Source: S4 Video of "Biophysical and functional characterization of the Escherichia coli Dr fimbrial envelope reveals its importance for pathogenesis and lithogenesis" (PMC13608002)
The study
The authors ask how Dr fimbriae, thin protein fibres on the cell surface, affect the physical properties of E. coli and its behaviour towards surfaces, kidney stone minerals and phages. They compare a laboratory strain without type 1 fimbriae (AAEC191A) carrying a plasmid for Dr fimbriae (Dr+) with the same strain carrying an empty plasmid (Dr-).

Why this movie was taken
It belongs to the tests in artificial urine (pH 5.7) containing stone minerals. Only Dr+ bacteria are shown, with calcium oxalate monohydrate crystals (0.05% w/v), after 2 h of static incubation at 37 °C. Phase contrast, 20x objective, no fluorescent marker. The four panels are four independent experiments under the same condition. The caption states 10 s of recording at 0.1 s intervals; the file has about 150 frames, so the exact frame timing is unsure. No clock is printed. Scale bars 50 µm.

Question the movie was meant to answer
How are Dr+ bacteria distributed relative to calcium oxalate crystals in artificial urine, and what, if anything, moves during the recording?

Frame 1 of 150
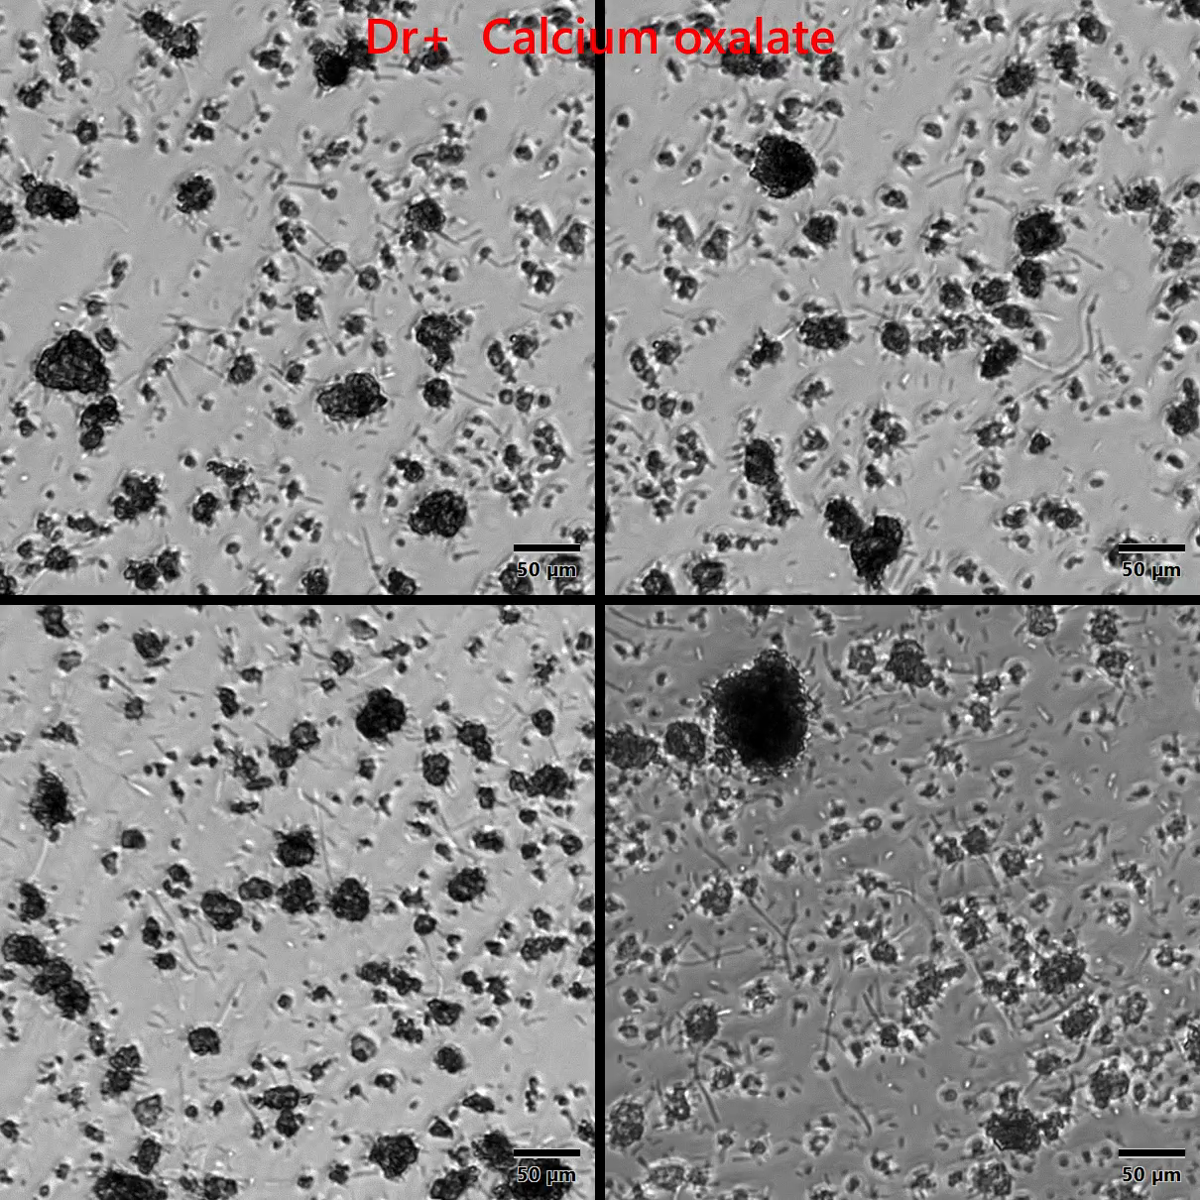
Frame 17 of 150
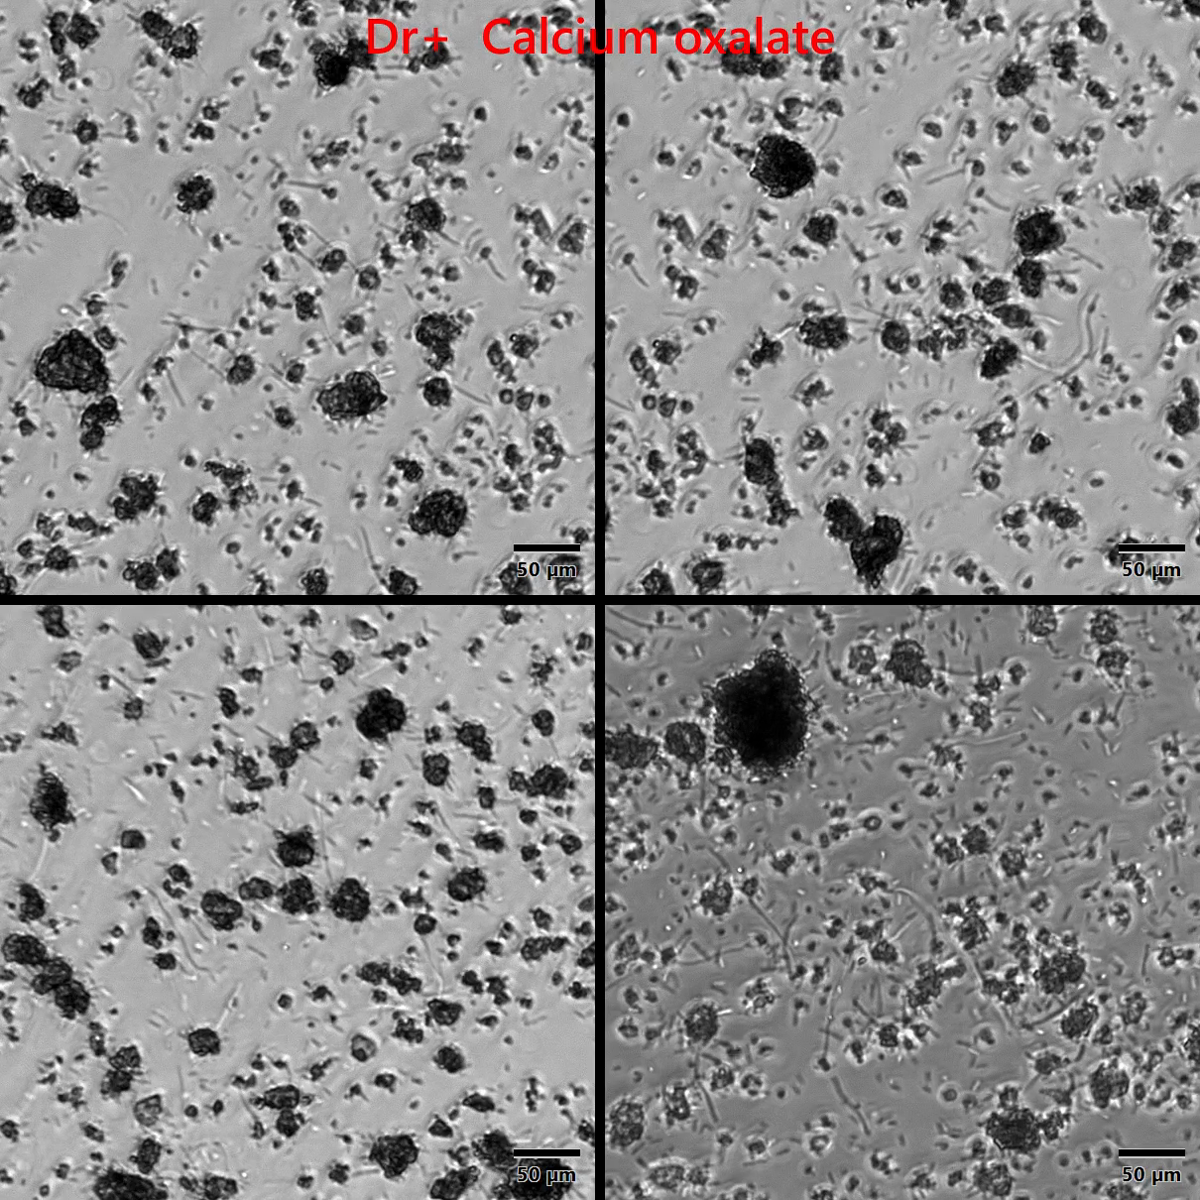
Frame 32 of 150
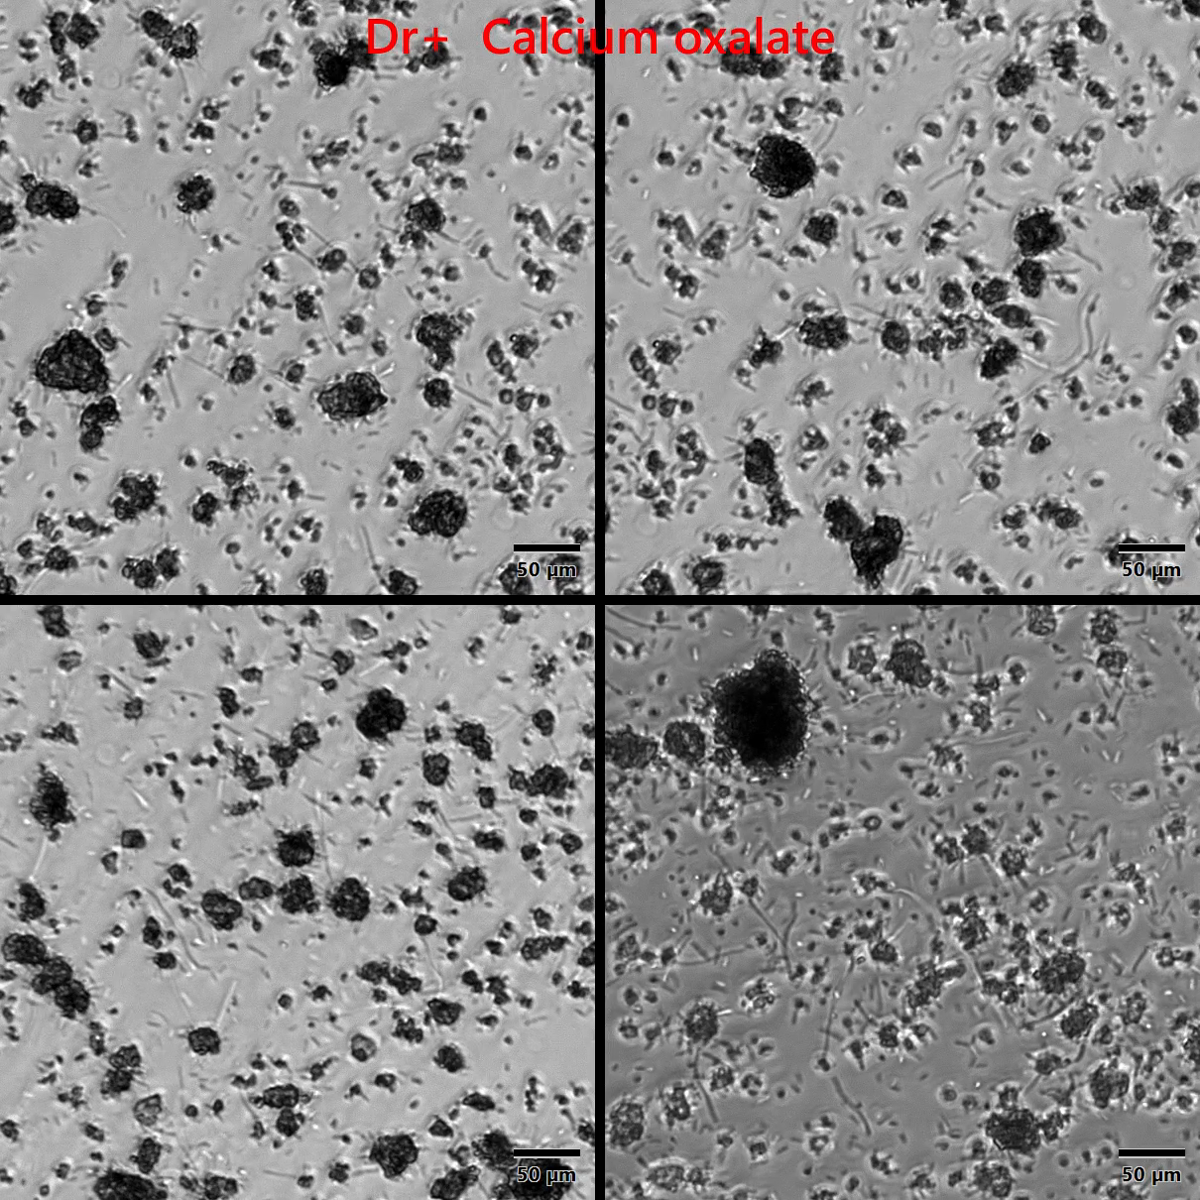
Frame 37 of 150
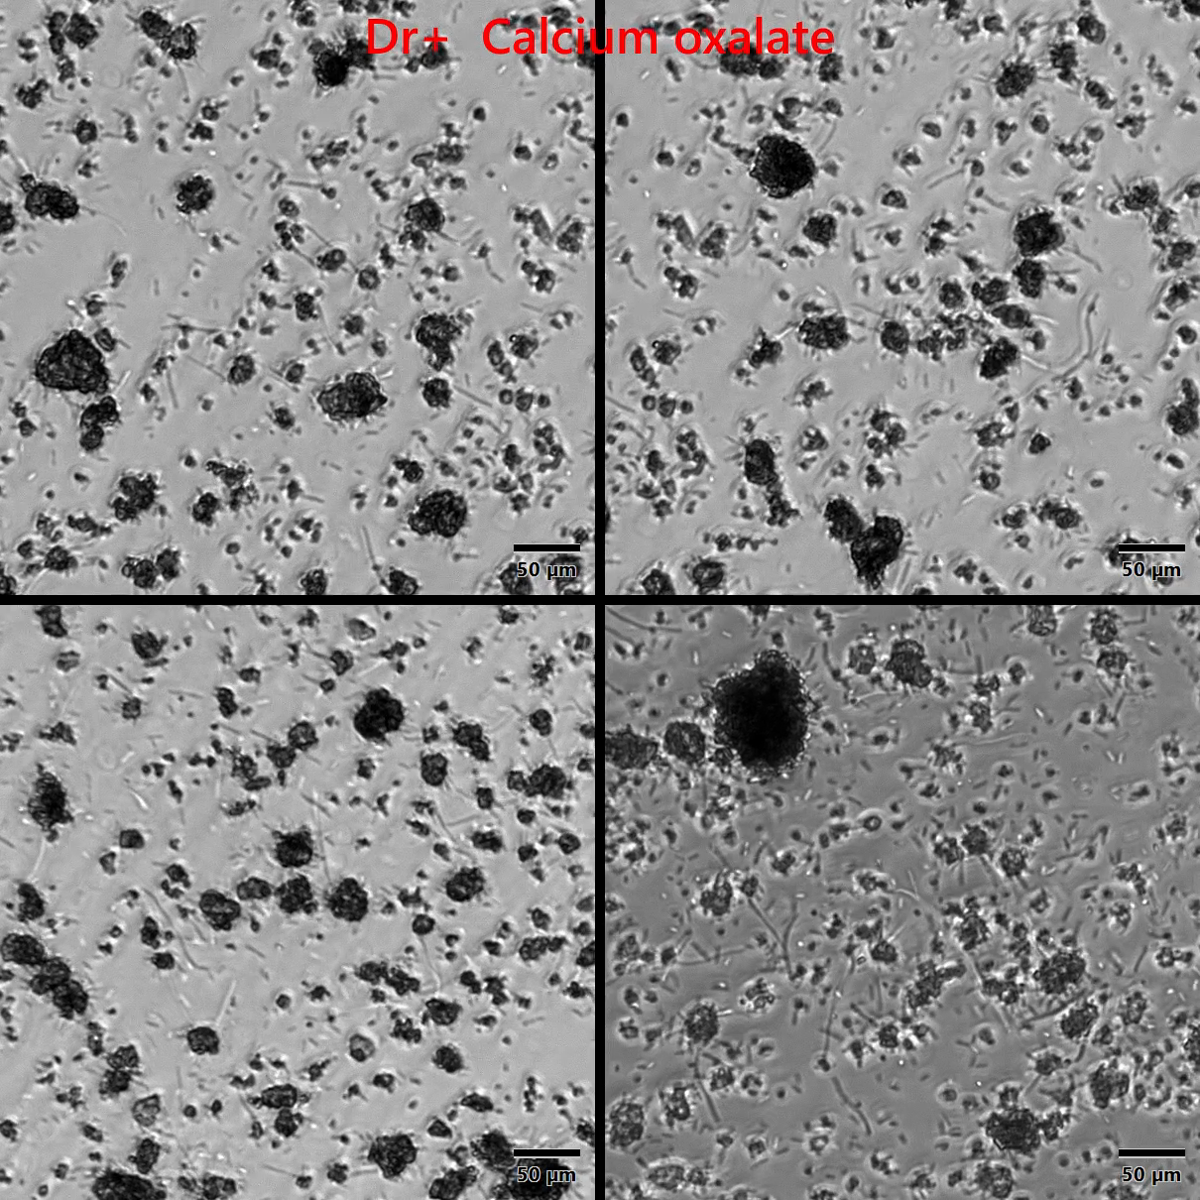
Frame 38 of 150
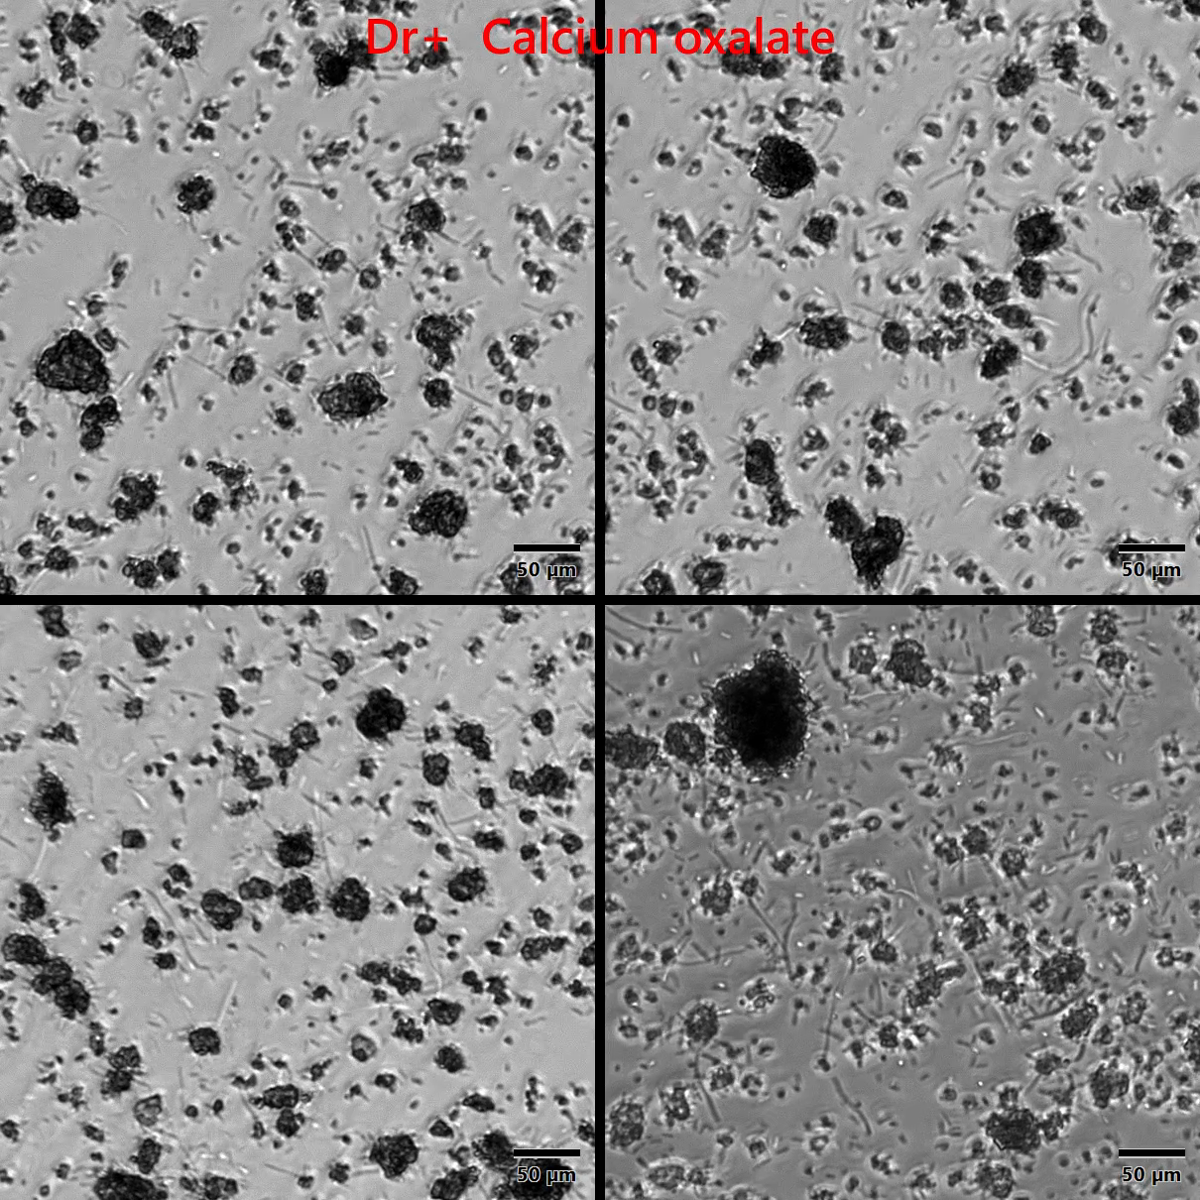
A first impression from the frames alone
A small minority of fringed crystals rock repeatedly while equally fringed neighbours stay still. Seen: a few clumps tilt or shift by about 1 to 3 µm on the printed bar and partly return, while mineral around them is still. This excludes flow and stage motion. Known: a grain of about 20 µm in water should diffuse only a few tenths of a micrometre in 1 s, and less near a floor. Inference: attached cells with working flagella, or threads levering on neighbours, drive these grains, so bacteria would act as motors on stone mineral. The summary's control count (none of 74 crystals with Dr- cells rock) fits a need for adhesion. Only some crystals move, so a further condition is needed, such as an unbalanced load of motile cells or a loose seat on the floor.

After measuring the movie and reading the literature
A few bacteria-covered mineral grains jiggle in place
About one in ten tracked calcium oxalate grains (19 of 192) in cultures of fimbriated E. coli rocked by 1.5 to 4.4 µm within 10 seconds, against 0 of 39 with non-fimbriated cells; the paper already reports this rocking, and its cause was not tested.

What moves the grains was not tested: these movies contain no non-flagellated, paralysed or killed cells and no bare crystals. What can be tested is whether grains rock, how many, and whether heat or flow would do it.

The rocking is real. I fitted position and angle of each sizeable calcium oxalate crystal and subtracted the motion of its neighbours. In the Dr+ movie 19 of 192 crystals ranged over more than 1.5 µm, the largest 4.4 µm; 18 of 181 remain after removing a strip shown twice. Neighbours 20 to 70 µm away stayed nearly still and rockers did not step together, which rules out drift and shared flow. At 37 °C viscosity, 18 of 19 rockers exceed three times free thermal motion at 0.13 s, but only 13 of 19 at 1 s, and one is at the thermal value.

With Dr- cells 0 of 39 calcium oxalate crystals passed 1.5 µm (p = 0.05), and with Dr+ cells on hydroxyapatite 0 of 22 (p = 0.23, not significant). One poorly fitted hydroxyapatite clump read 1.84 µm. Each control is one recording. Moving small objects are about as common in the Dr- field, though crowded linking makes this an upper bound. Attached live cells remain the best driver, about 75% likely; flagella are inferred.

Several things narrow the first reader's claim. Extents form a continuous tail, so there is no sharp class of still grains. The first two panels are overlapping crops of one recording, so rocking occurs in two of three recordings, not four. Rockers do not differ significantly in size or static fringe, which agrees with 'equally fringed', and threads touch 4 of 19 rockers and 3 of 19 still crystals. I withdraw the livelier fringe as a possible cause: the motion itself produces it.

The paper already states that cumulative motility of attached Dr+ cells causes visible oscillations and occasional displacement of the crystals, citing this video, and its reply to reviewers repeats it. Figures S9 to S11 are stills; Fig 10 could not be opened. Beads driven by attached E. coli are known, and a flagellum moving a bead has been shown with a non-flagellated control. What is left as new is the count, the amplitudes and the thermal comparison. What selects the moving tenth is open, and uneven pushing with variable seating is the ordinary answer.

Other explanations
1. Thermal motion of loose grains: against, 18/19 exceed 3 times free diffusion at 0.13 s; for, one rocker is at 0.97, and at 1 s six of 19 are below 3 times. About 5% for the group.
2. Free swimmers hitting grains: moving small objects (over 5 µm in 1 s) are 11-15% of tracks with Dr+ CaOx and 10% with Dr- CaOx (106/1052), so moving cells are present where crystals stay still. Simple linking in a crowd can create false jumps, so this is an upper bound. About 9%.
3. Long threads as levers: scored from shuffled crops before the key was opened, 4/19 rockers and 3/19 size-matched still crystals touch a thread (p = 1). Not fully blind, since six rockers had been seen before; single frame. As the sole cause about 8%.
4. Drift, flow, stage or codec: excluded as main cause. About 1%.
5. Tracker pulled by the fringe: overlays of six rockers show the core displaced. About 2% for the large movers, more for 0.6-1 µm.
6. Looser seating of crystals in the Dr+ recordings: cannot be excluded with one Dr- CaOx recording, but does not by itself exceed the thermal limit.

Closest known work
Nearest: PMC13608002 (source, opened): same phenomenon and explanation, qualitative. Left as new: only the numbers (19/192, amplitudes, thermal ratio).
PMC5604384 (opened): E. coli bound at random orientations on 2.2 µm beads, summed pushes move the bead; free small beads, not about 20 µm mineral on a floor.
PMC9568603 (opened): Caulobacter on a trapped bead; flagellum displaces it with 1.2-1.5 pN, and the flgDE control shows only Brownian motion; has the control missing here.
PMC5473323 (opened): E. coli carrying beads, pili-mediated attachment to surfaces; no crystals.
PMC6848068 (opened): E. coli flagella promote CaOx growth and aggregation; matching passages describe no crystal motion.
PMC4598009, PMC13086583 (abstracts only): CaOx adhesion; swimming E. coli turning discs.

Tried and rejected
Drift and flow (neighbour subtraction, cross-correlation of rockers); loops or splices (none found, frames 35-38 removed); a defined frequency (none); size, static fringe and thread contact as predictors (none significant); sparse fringe in shuffled crops, 5/19 rockers and 6/19 still (p = 1); livelier fringe as predictor (withdrawn, explained by the motion itself); four independent panels (rejected, first two are one recording). One script gave no output and was rerun in parts. Dr- HA could not be scored because its crystals are bright.

